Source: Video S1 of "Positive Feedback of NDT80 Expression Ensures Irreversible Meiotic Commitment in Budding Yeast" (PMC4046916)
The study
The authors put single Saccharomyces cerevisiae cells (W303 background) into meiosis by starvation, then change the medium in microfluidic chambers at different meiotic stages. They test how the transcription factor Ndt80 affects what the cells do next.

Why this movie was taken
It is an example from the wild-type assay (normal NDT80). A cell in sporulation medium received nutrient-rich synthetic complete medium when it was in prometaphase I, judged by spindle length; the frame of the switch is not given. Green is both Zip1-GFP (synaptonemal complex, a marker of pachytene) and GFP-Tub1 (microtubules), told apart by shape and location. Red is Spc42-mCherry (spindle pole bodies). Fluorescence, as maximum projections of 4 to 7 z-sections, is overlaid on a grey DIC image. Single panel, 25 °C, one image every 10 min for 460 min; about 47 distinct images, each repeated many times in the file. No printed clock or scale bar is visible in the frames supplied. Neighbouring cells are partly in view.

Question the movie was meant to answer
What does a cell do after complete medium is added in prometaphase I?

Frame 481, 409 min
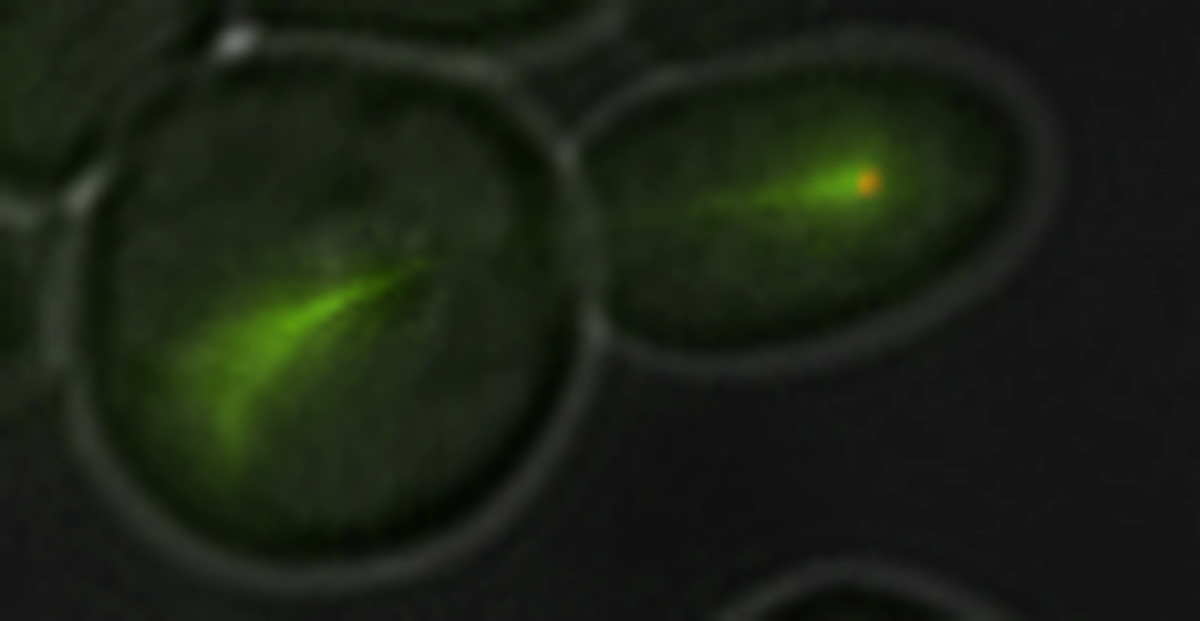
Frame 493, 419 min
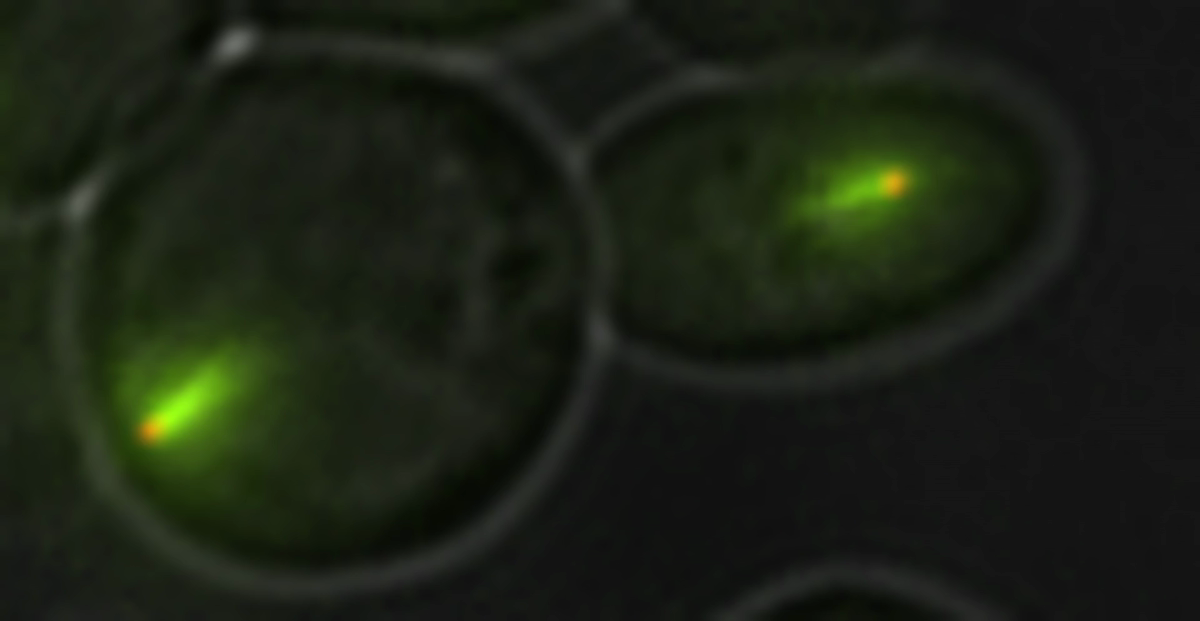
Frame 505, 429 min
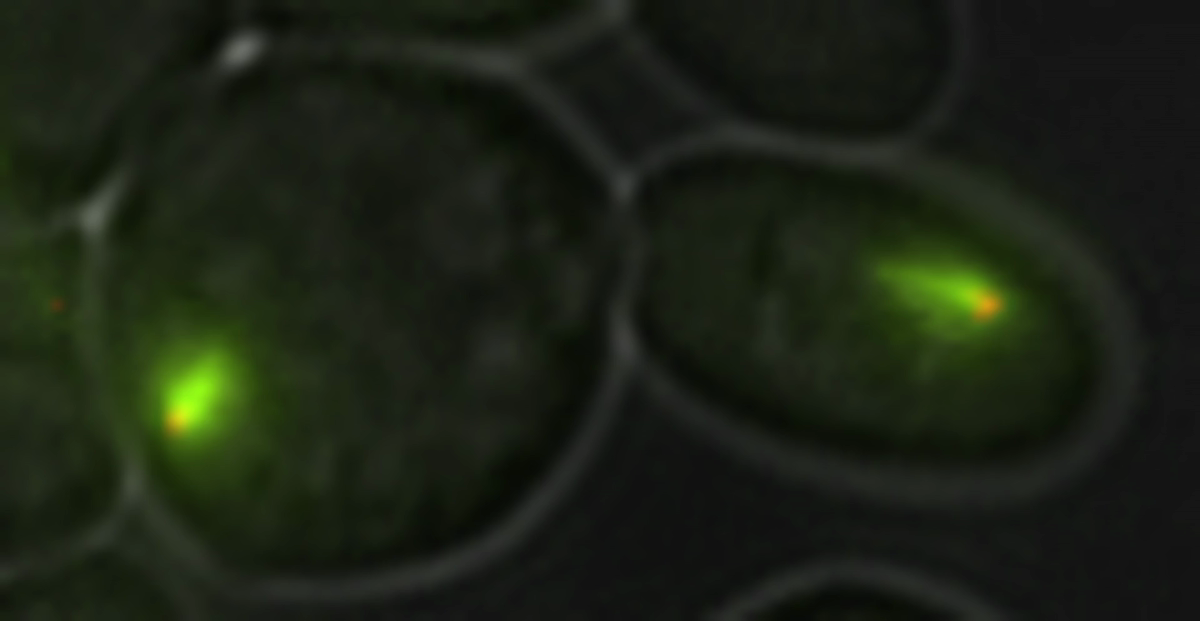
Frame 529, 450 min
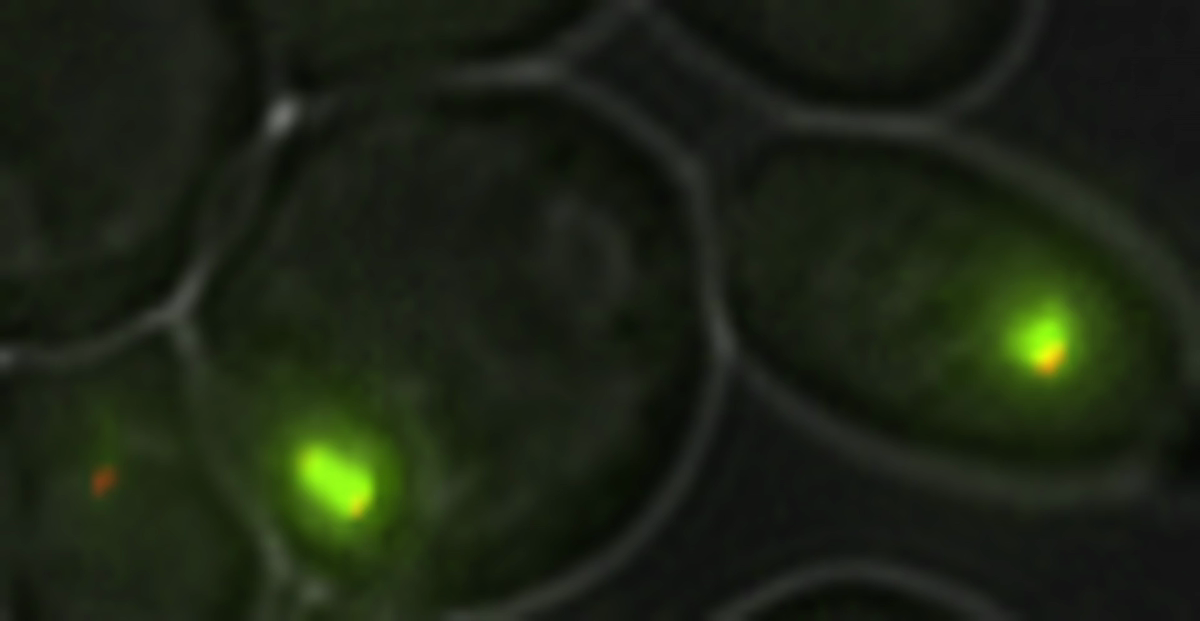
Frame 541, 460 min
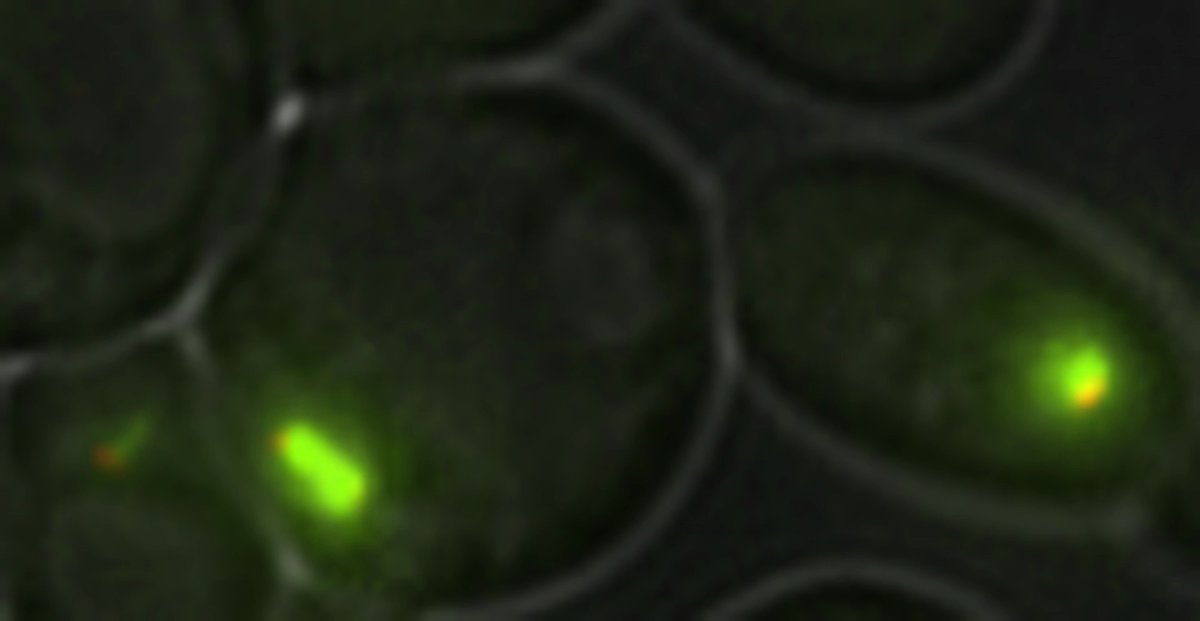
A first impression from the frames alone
The mother seems to rebuild a bipolar spindle within about 40-50 min of breaking the last one, with no visible bud. Seen: the anaphase spindle has broken at 409 min and a single-pole rod is left by 419 min. A thicker bar with probable Spc42 at both ends is present at 450 and 460 min, and no second bud is visible. Known: a mitotic cell normally passes START, duplicates its pole body and buds before making a short spindle, whereas between meiosis I and II pole bodies reduplicate quickly without S phase or budding. Inference: this may be a hybrid cycle in which pole reduplication and spindle assembly run on leftover Ndt80-driven cyclins or Cdc5, possibly without a complete S phase. A large mother with a very short G1 and a bud hidden above or below the focal plane is the ordinary alternative.

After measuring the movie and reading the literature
Mother cell simply starts its next mitotic division
About 40 minutes after its first mitotic division this mother yeast cell has what looks like a new two-poled spindle, most likely an ordinary next cell cycle: in the one comparable movie the same sequence comes with a new bud, and in this one the crop and crowding make it impossible to say that there is no bud.

The first reader saw the mother rebuild a two-poled spindle soon after her first mitotic division, saw no bud, and suggested a hybrid cycle carried by leftover meiotic factors. This is one event in one cell, and two tests it needs, an uncropped 3D view and a G1 or replication marker, cannot be run here.

The spindle is probably real. The anaphase spindle is intact at frame 469 and broken at 481. After removing overlay bleed-through, the mother has one Spc42 spot at 493, 505 and 517, then one at each end of the bar at 529 and 541, 68 and 91 px apart. Nothing remains between them under saturated green, and single-pole bars show no false far-end spot in three of three images. Against this, the second pole is dim and disappears if the correction is raised from 0.55 to 0.65, which the earlier, known poles survive. The interval is 40 min from the first broken image.

The absence of a bud does not hold. The crop ends just below the mother. Her lower-left wall, smooth at 481-493, bends at 505 and by 517 is interrupted between two bright junctions, next to the spindle. The object beyond is mostly out of frame and may be a bud or an arriving neighbour.

Video S4 shows what this movie crops away. Its first spindle is broken at 421; the mother has a clear new bud at 445, two poles at 457, and a spindle across the new neck at 493. That is one of one scorable mother, and of a low-Ndt80 mutant, so it supports the sequence, not the genotype. Video S3's mother rebuds about 30 min after her spindles break, but without a pole marker.

The tempo is expected: mothers pass Start faster than daughters, and poles duplicate in G1. The meiosis I to II interval in Video S2 is equally short, so speed alone does not separate the programmes. The hybrid idea has no positive evidence; NDT80 RNA and protein fall within 15-30 min of complete medium in other assays, and this division comes about 250 min after it, if Figure 2D is this cell.

The paper says only that this cell buds and divides; Figures 2D and 6A stop at the first nuclear division. What is left as new is a single untimed interval.

Verdict: a probable new spindle, an untestable 'no bud', and an ordinary second mitotic cycle as by far the likeliest reading. The cause is not tested.

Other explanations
1) Hybrid meiosis-like reduplication without S phase or budding, on leftover Ndt80 products (about 4%). For: in S2 a true meiosis I to II interval also gives two spindles about 30 min after anaphase (325 to 361), so tempo alone cannot exclude it. Against: S4 has a similar tempo with a bud; Ndt80 protein falls sharply within 15 min of complete medium in the inducible strain and NDT80 RNA within 30 min in earlier work (text), while Fig 2D, apparently this cell flipped, has anaphase 250 min after medium. Cdc5 or cyclin persistence was not measured. 2) Not bipolar: one pole plus bleed-through (about 6%). For: weak, factor-sensitive second spot, two images only. Against: no false far-end spot in 3 of 3 single-pole mother images, zero between the ends, and a longer bar at 541. 3) Spindle slightly before a visible bud: normal variation, included in the best explanation. 4) Lower-left object is a neighbour and the bud is elsewhere: compatible with the best explanation, undecided.

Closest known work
PMC4046916 (source, opened): same movie and return to mitosis; second cycle not timed. PMC2756959 (opened, passages): nearest outside paper; mothers pass Start faster than daughters and show little size control; vegetative cells, not return to growth. PMC5266553 (opened, passages): normal G1 pole duplication, and Cdc14-driven reduplication between meiosis I and II; the latter is the hybrid's mechanism but in true meiosis. PMC3369947 (abstract only, not opened): return to growth with pseudohyphal development. The authors' earlier return-to-growth study (their reference 38) was not found by search. Left as new: only one unplotted interval in one cell.

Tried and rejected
Tried to prove a new mother bud from the unwrapped wall contour: the wall change is real, but neighbour contacts look alike, so no bud is claimed. Tested bleed-through for the second pole: it passes at the calibrated factor and against single-pole controls but fades at higher factors, which lowered confidence. A new bright junction at the daughter's distal edge at 529-541 may be her own bud but leaves the frame. Green sums were not used, because green saturates. The S4 residual has background spots of 10-18, so its second pole at 469 is not counted; 457 and 481 are.

